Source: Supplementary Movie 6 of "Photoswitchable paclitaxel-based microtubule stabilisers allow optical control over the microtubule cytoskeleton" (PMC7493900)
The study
The authors make paclitaxel analogues carrying an azobenzene switch (AzTax), designed so that near-UV/violet light changes the compound's shape, and test them on microtubules in vitro and in living cells.

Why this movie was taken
It belongs to the tests of subcellular use in neurons. A cultured primary hippocampal neuron (rat in the main text, mouse in the methods), 9 days in vitro, expresses EB3-tdTomato (grey), which labels the growing ends of microtubules. It is in medium with 0.5 µM AzTax3MP and 1% DMSO, imaged from just after the compound was added. The blue outline on one process appears to be the region pulsed with 405 nm light (called a violet box in the paper), from 2 min onward, every 4 s; the inset appears to enlarge it. Spinning-disk confocal, one frame every 4 s for 10 min; clock in min:s. Scale bar 20 µm. A companion recording was made with DMSO only.

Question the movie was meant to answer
Does the EB3 signal change over time, inside the illuminated region or elsewhere in the neuron, and if so when?

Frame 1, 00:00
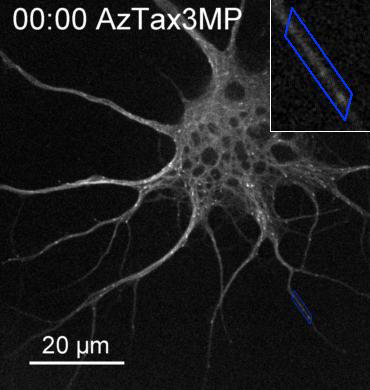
This neuron is building and rebuilding its microtubules, the tracks that support its neurites and carry cargo along them. EB3 recognises the GTP-like tubulin cap of a growing plus end, so each growing end should carry a short EB3-tdTomato comet that is lost when growth pauses or switches to shrinkage. Unbound EB3, and weaker binding along the lattice, add a diffuse or fibrous background. Paclitaxel binds β-tubulin inside the microtubule and stabilises the lattice; in other cells, taxanes suppress normal growth and deplete EB comets. AzTax3MP puts that activity on an azobenzene switch, and the experiment asks whether 405 nm light can change growth in one neurite while the rest of the cell continues.

No pulses have been given yet in this recording, and the compound has only just been added, so this is close to a baseline, although the same neuron and neurite also appear in the DMSO-only recording. EB3 puncta dot the soma and dendrite bases, consistent with many growing ends, among fibrous signal that is brightest in the thick dendrites. EB3 is excluded from rounded compartments in the soma, probably vacuoles or large organelles; the DMSO recording shows the same ones, so AzTax3MP is unlikely to have made them. The target, about 8 µm of thin neurite beyond a branch point, holds only a few faint puncta. One frame cannot show whether they move, so growth there remains an inference.

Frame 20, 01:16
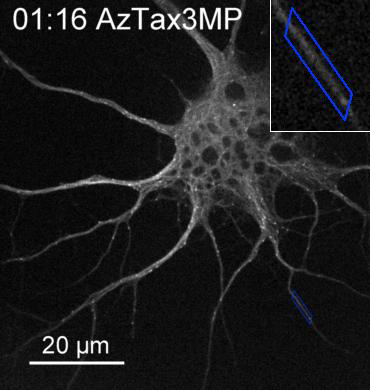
Microtubule plus ends are still growing and being replaced throughout this pre-pulse minute. EB3 comets run through the soma and dendrite bases at about 0.12 µm/s, and most can be followed for only about 20 s, while the fibrous signal along the thick dendrites and the larger EB3-free compartments keep their layout. That contrast fits short-lived caps on a longer-lived microtubule array. Comets at the dendrite bases are as numerous at 01:16 as in the first half-minute, and the cell as a whole has lost only a few percent, so there is little sign yet that unilluminated AzTax3MP is acting.

The target neurite is growing microtubules too. Comets repeatedly appear in its middle or outer part and run away from the soma at roughly 0.1 µm/s: one sets out around 00:40, and another is near the distal end at 01:16. They seldom start in the part nearest the soma, so new growth probably begins within the segment itself, perhaps by rescue of existing microtubules. All those followed move outward, so these growing ends are plus-end-out. Each leaves the segment within seconds, so short quiet gaps are normal here.

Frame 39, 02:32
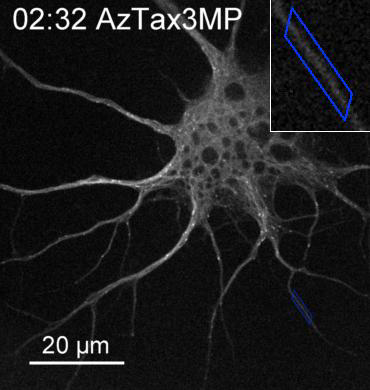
The neuron keeps growing microtubules through the switch from baseline to illumination, which started at 02:00. EB3 comets still run through the soma and dendrite bases at 02:32, but across the cell they are already 15 to 20% fewer than in the first half-minute. The fall begins before the first pulse and is larger than in the DMSO recording of the same neuron over the same time, so weak activity of unilluminated AzTax3MP is possible.

In the target neurite, plus-end growth carries on through the first pulses. One comet runs outward from about 01:32 to 01:56, and another sets out at 02:00, brightens by 02:08 and passes the distal edge by about 02:20, both at roughly 0.1 µm/s. Light within each pulse should isomerise the azobenzene almost at once, so the steady run of that second comet means several pulses did not stop a microtubule that was already growing. Perhaps too little of the light-formed isomer had yet bound. The dim, fairly even signal at 02:20 and 02:32 follows its exit and is no longer than gaps seen before light, so there is no sign of a local response yet.

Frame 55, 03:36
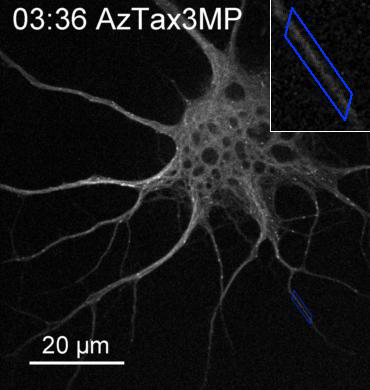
Microtubule growth persists across the neuron after more than a minute and a half of pulses, but fewer plus ends are growing. EB3 comets have fallen to about 70% of their number in the first minute, while in the DMSO recording of the same neuron they stay nearly constant. Those that remain still move, and a bright one runs along the sister branch from the same branch point at 03:36. A small molecule could spread from the target through the cell within seconds to minutes, and unilluminated AzTax3MP may also act, so this wider decline has more than one possible source.

Inside the target, a new comet appears at 02:36 and runs outward about 3 µm at roughly 0.1 µm/s, leaving the distal edge by about 03:08, while another just ahead of it leaves by about 02:48. A growing end could therefore still appear after half a minute of pulses and move at its earlier pace. After that comet leaves, the segment holds only low, fairly even EB3 to 03:36. This may be early suppression by the light-formed isomer, but the gap is only slightly longer than those before light, so a local response remains unproven.

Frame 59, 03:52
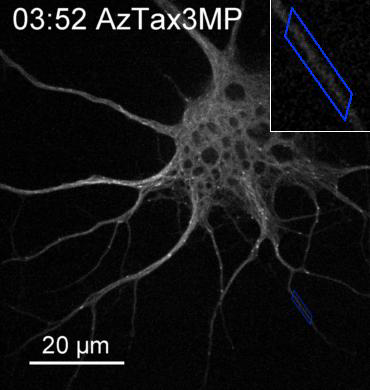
The neuron's other neurites keep growing microtubules while the pulsed segment stays quiet. EB3 comets elsewhere continue their slow decline through these few seconds, with no sudden loss or recovery; the overall darkening of the picture at this time is a fall in background light, not a loss of caps. Near the target, a plus end grows along the sister branch, just past the shared branch point at 03:52, at about 0.13 µm/s, and the looping neurite also carries a punctum. Plus ends are therefore still capped and advancing within several micrometres of the light.

Inside the target, EB3 remains low and fairly even throughout, with no distinct comet, extending the quiet spell since the last one left at about 03:08 to more than 40 s. Before light, a new comet appeared there about every half-minute, so this gap is becoming unusual. This is the pattern expected if the light-formed isomer is suppressing growth locally, but one missed comet could still be chance.

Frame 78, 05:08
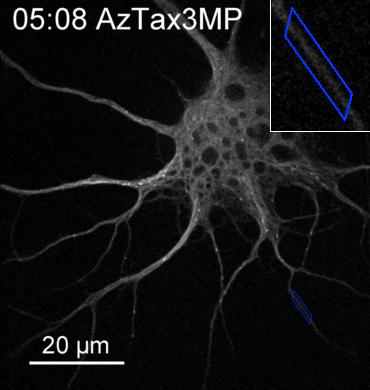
The neuron is losing growing plus ends over the whole cell, while the pulsed segment has none. EB3 comets at 05:08 are only about half as numerous as in the first minute, in the soma and dendrite bases as well as in thin neurites, although the looping neurite near the target and others still carry some. EB3 brightness in the soma is unchanged above background, so bleaching does not account for the loss, and the DMSO recording of the same neuron keeps nearly all its comets. A taxane-like action beyond the target is therefore likely, from photoswitched compound that has spread, from unilluminated AzTax3MP, or both.

In the target, no comet appears for two minutes, where one came about every half-minute before light. The segment's EB3 is about a quarter dimmer than at the start and fairly even. Local suppression is plausible: small molecules diffuse out of 8 µm quickly, but pulses every 4 s would keep replenishing the light-formed isomer, and microtubule binding could retain some. Loss here came sooner and went further than in the cell overall. The same pulses did not dim this neurite in DMSO, which makes bleaching a weak rival.

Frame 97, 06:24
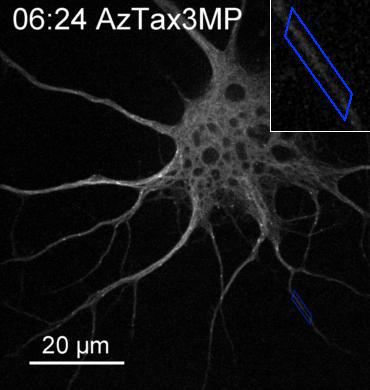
Growing plus ends outside the target continue to dwindle. EB3 comets are still visible in the soma and dendrite bases at 05:20 and 05:44, in different places each time, but by 06:24 they are well below half their number in the first minute, while the fibrous signal along the thick dendrites stays. The ends that remain grow at the same pace as before, about 0.12 µm/s. Fewer growing ends at a nearly normal speed is what taxanes would be expected to give: in MCF7 cells, paclitaxel cut the time microtubules spent growing by up to half but slowed growth itself by 13% at most (PMC4015978). The compound therefore probably lowers how often microtubules grow here, rather than how fast.

The pulsed segment shows no distinct comet, extending the quiet spell to more than three minutes. Chance gaps no longer explain this easily, and local suppression is the better reading, added to the cell-wide decline. The segment keeps a dim, even EB3 signal that has stopped falling, so the reporter is still there; that signal is probably unbound or lattice-associated EB3.

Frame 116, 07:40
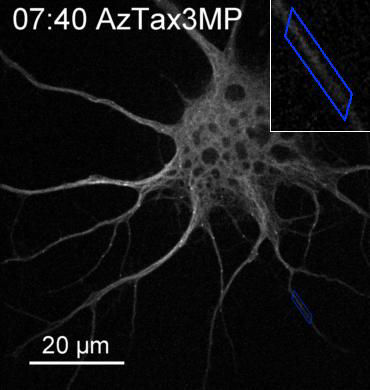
The neuron still grows microtubules outside the target, but the loss is not recovering. EB3 comets appear in new positions at the dendrite bases at 06:36, 07:04 and 07:16, yet over the whole cell they fall to about 40% of their number in the first minute by 07:40, and at the dendrite bases to about a third. A thin neurite leaving the soma keeps its comets almost undiminished, so the loss is uneven and thin processes can still support growth.

The pulsed segment shows no distinct comet, so the quiet spell now exceeds four and a half minutes. Comets running at 0.1 µm/s would take 30 s or more to cross its outer half, so every-4-s imaging should not miss them. In the DMSO recording, comets kept running through this same neurite during the same pulses, so light alone does not explain the absence; local suppression by light-formed AzTax3MP does. The neurite itself stays intact, consistent with caps being lost without the tracks collapsing.

The sister branch, until now smooth, develops a small kink partway along it between about 07:20 and 07:40. It could be buckling of the shaft or the start of a side protrusion; one neurite cannot show whether the compound caused it.

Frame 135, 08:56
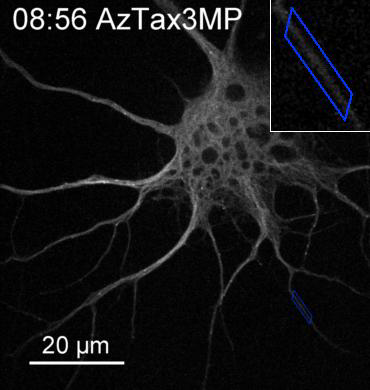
The neuron keeps some plus ends growing outside the target after almost seven minutes of pulses, but their number goes on falling, to about a third of that in the first minute. EB3 comets still mark the thick dendrites at 07:52 and 08:04, a thin neurite leaving the soma carries a row of them at 08:32, and the looping neurite, roughly 7 µm from the target, still carries several at 08:56. The decline is similar close to the target and far from it. That fits compound acting throughout the cell better than slow spread from one spot, though fast diffusion could also hide a gradient.

The pulsed segment shows no distinct comet, extending the quiet spell to nearly six minutes. Just before it, a plus end passes the branch point and advances toward the target at about 0.08 µm/s from about 07:48, then is lost near the segment's near edge at about 08:44. Growth can therefore reach the target from the soma side, but does not yet enter it. The segment is no dimmer than at 07:40, so bleaching is not progressing.

The kink in the sister branch deepens into a small bend or loop by 08:28, so that neurite is changing shape.

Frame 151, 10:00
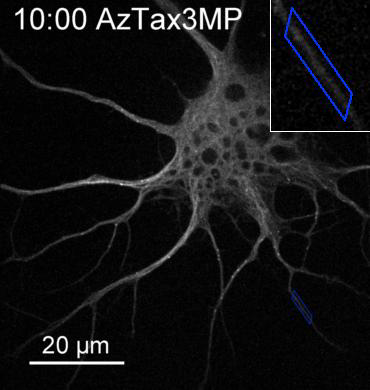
The neuron ends the recording with some microtubules still growing outside the target, after eight minutes of pulses, but with only about 30% of the comets it had in the first minute. At 10:00 EB3 marks new positions in the upper dendrite base and in the thick dendrite on the target's side of the soma, and the looping neurite still carries puncta. In the DMSO recording, the same neuron under the same pulses kept almost 90% of its comets, so the cell-wide loss needs the compound.

No distinct comet crosses the pulsed segment. Another plus end grows from the branch point and reaches its near edge at about 09:30, and EB3 is slightly brighter just inside at 10:00. Caps from the soma side may thus begin to enter, but the last patch is too faint and brief to be sure.

Overall, the last comet in the target left at about 03:08, roughly a minute after the first pulse, and none crossed it in the next seven minutes, whereas comets kept running there in DMSO. That fits sustained suppression by light-formed AzTax3MP, fastest and most complete in the target, on top of a slower loss across the neuron. This recording cannot say how much of that slower loss comes from spread of the light-formed isomer and how much from unilluminated compound.

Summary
The neuron maintains its neurites with microtubules whose growing plus ends carry short-lived EB3 caps, over a more persistent array seen as fibrous signal in the thick dendrites. AzTax3MP is meant to let light switch on taxane-like stabilisation, which in other cells suppresses normal growth and removes EB comets.

Before light (00:00 to 02:00), EB3 comets ran through the soma, dendrites and target neurite; in the target a new one set out about every half-minute and moved outward at roughly 0.1 µm/s. Pulses began at 02:00. Comets starting at about 02:00 and 02:36 still ran outward at that pace, and the last left the target at about 03:08. None crossed it afterwards, although plus ends growing from the branch point reached its near edge at about 08:44 and 09:30. Elsewhere, comets declined steadily to about 70% of their starting number by 03:36, half by 05:08 and 30% by 10:00, without slowing. The target neurite stayed continuous, and its dim EB3 levelled off, so the light did not visibly break it down or bleach it away.

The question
Yes. Inside the target, EB3 changes from repeated outward comets to none from about 03:08, roughly a minute after the first pulse. Elsewhere, comets become fewer from the start of the recording to its end, but never disappear. In the DMSO recording of the same neuron, with the same pulses, comets kept running through the target and the whole cell kept almost 90% of them, so light or imaging alone explains neither change. The target's faster, complete loss fits local suppression by light-formed AzTax3MP. The cell-wide loss shows that the effect was not confined: spread of that isomer, dark activity of the compound, or both could cause it. A second neuron in AzTax3MP also lost about two-thirds of its comets, but some still ran through its pulsed region after light began, so complete local loss is not shown to be general. AzTax3MP without pulses is the missing control.

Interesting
Fewer plus ends grew, but those left moved at an unchanged 0.12 µm/s. Paclitaxel does much the same in MCF7 cells, cutting time spent growing more than growth speed (PMC4015978). I am fairly confident of the pattern here; whether microtubules pause longer or start growing less often is unknown, and a tubulin label that shows non-growing ends would tell.

The soma contains many EB3-free rounded compartments, mostly keeping their layout. They are also present in DMSO, so the compound did not make them. They could be vacuoles or swollen organelles, perhaps reflecting stress or overexpression; I am unsure what they are. Lysosome, endosome and membrane dyes, with untransfected neighbours, would test this.

The sister branch kinks from about 07:20 to 07:40 and is bent or looped by 08:28, which the DMSO recording does not show. It could be buckling of stabilised microtubules or a small protrusion (low confidence). The target neurite's faint tip extends about 1.5 µm by 03:00 and has drawn back by 10:00 to roughly its starting length; this could be ordinary tip movement or follow from lost growth (low confidence). A membrane marker and more neurons would test both.

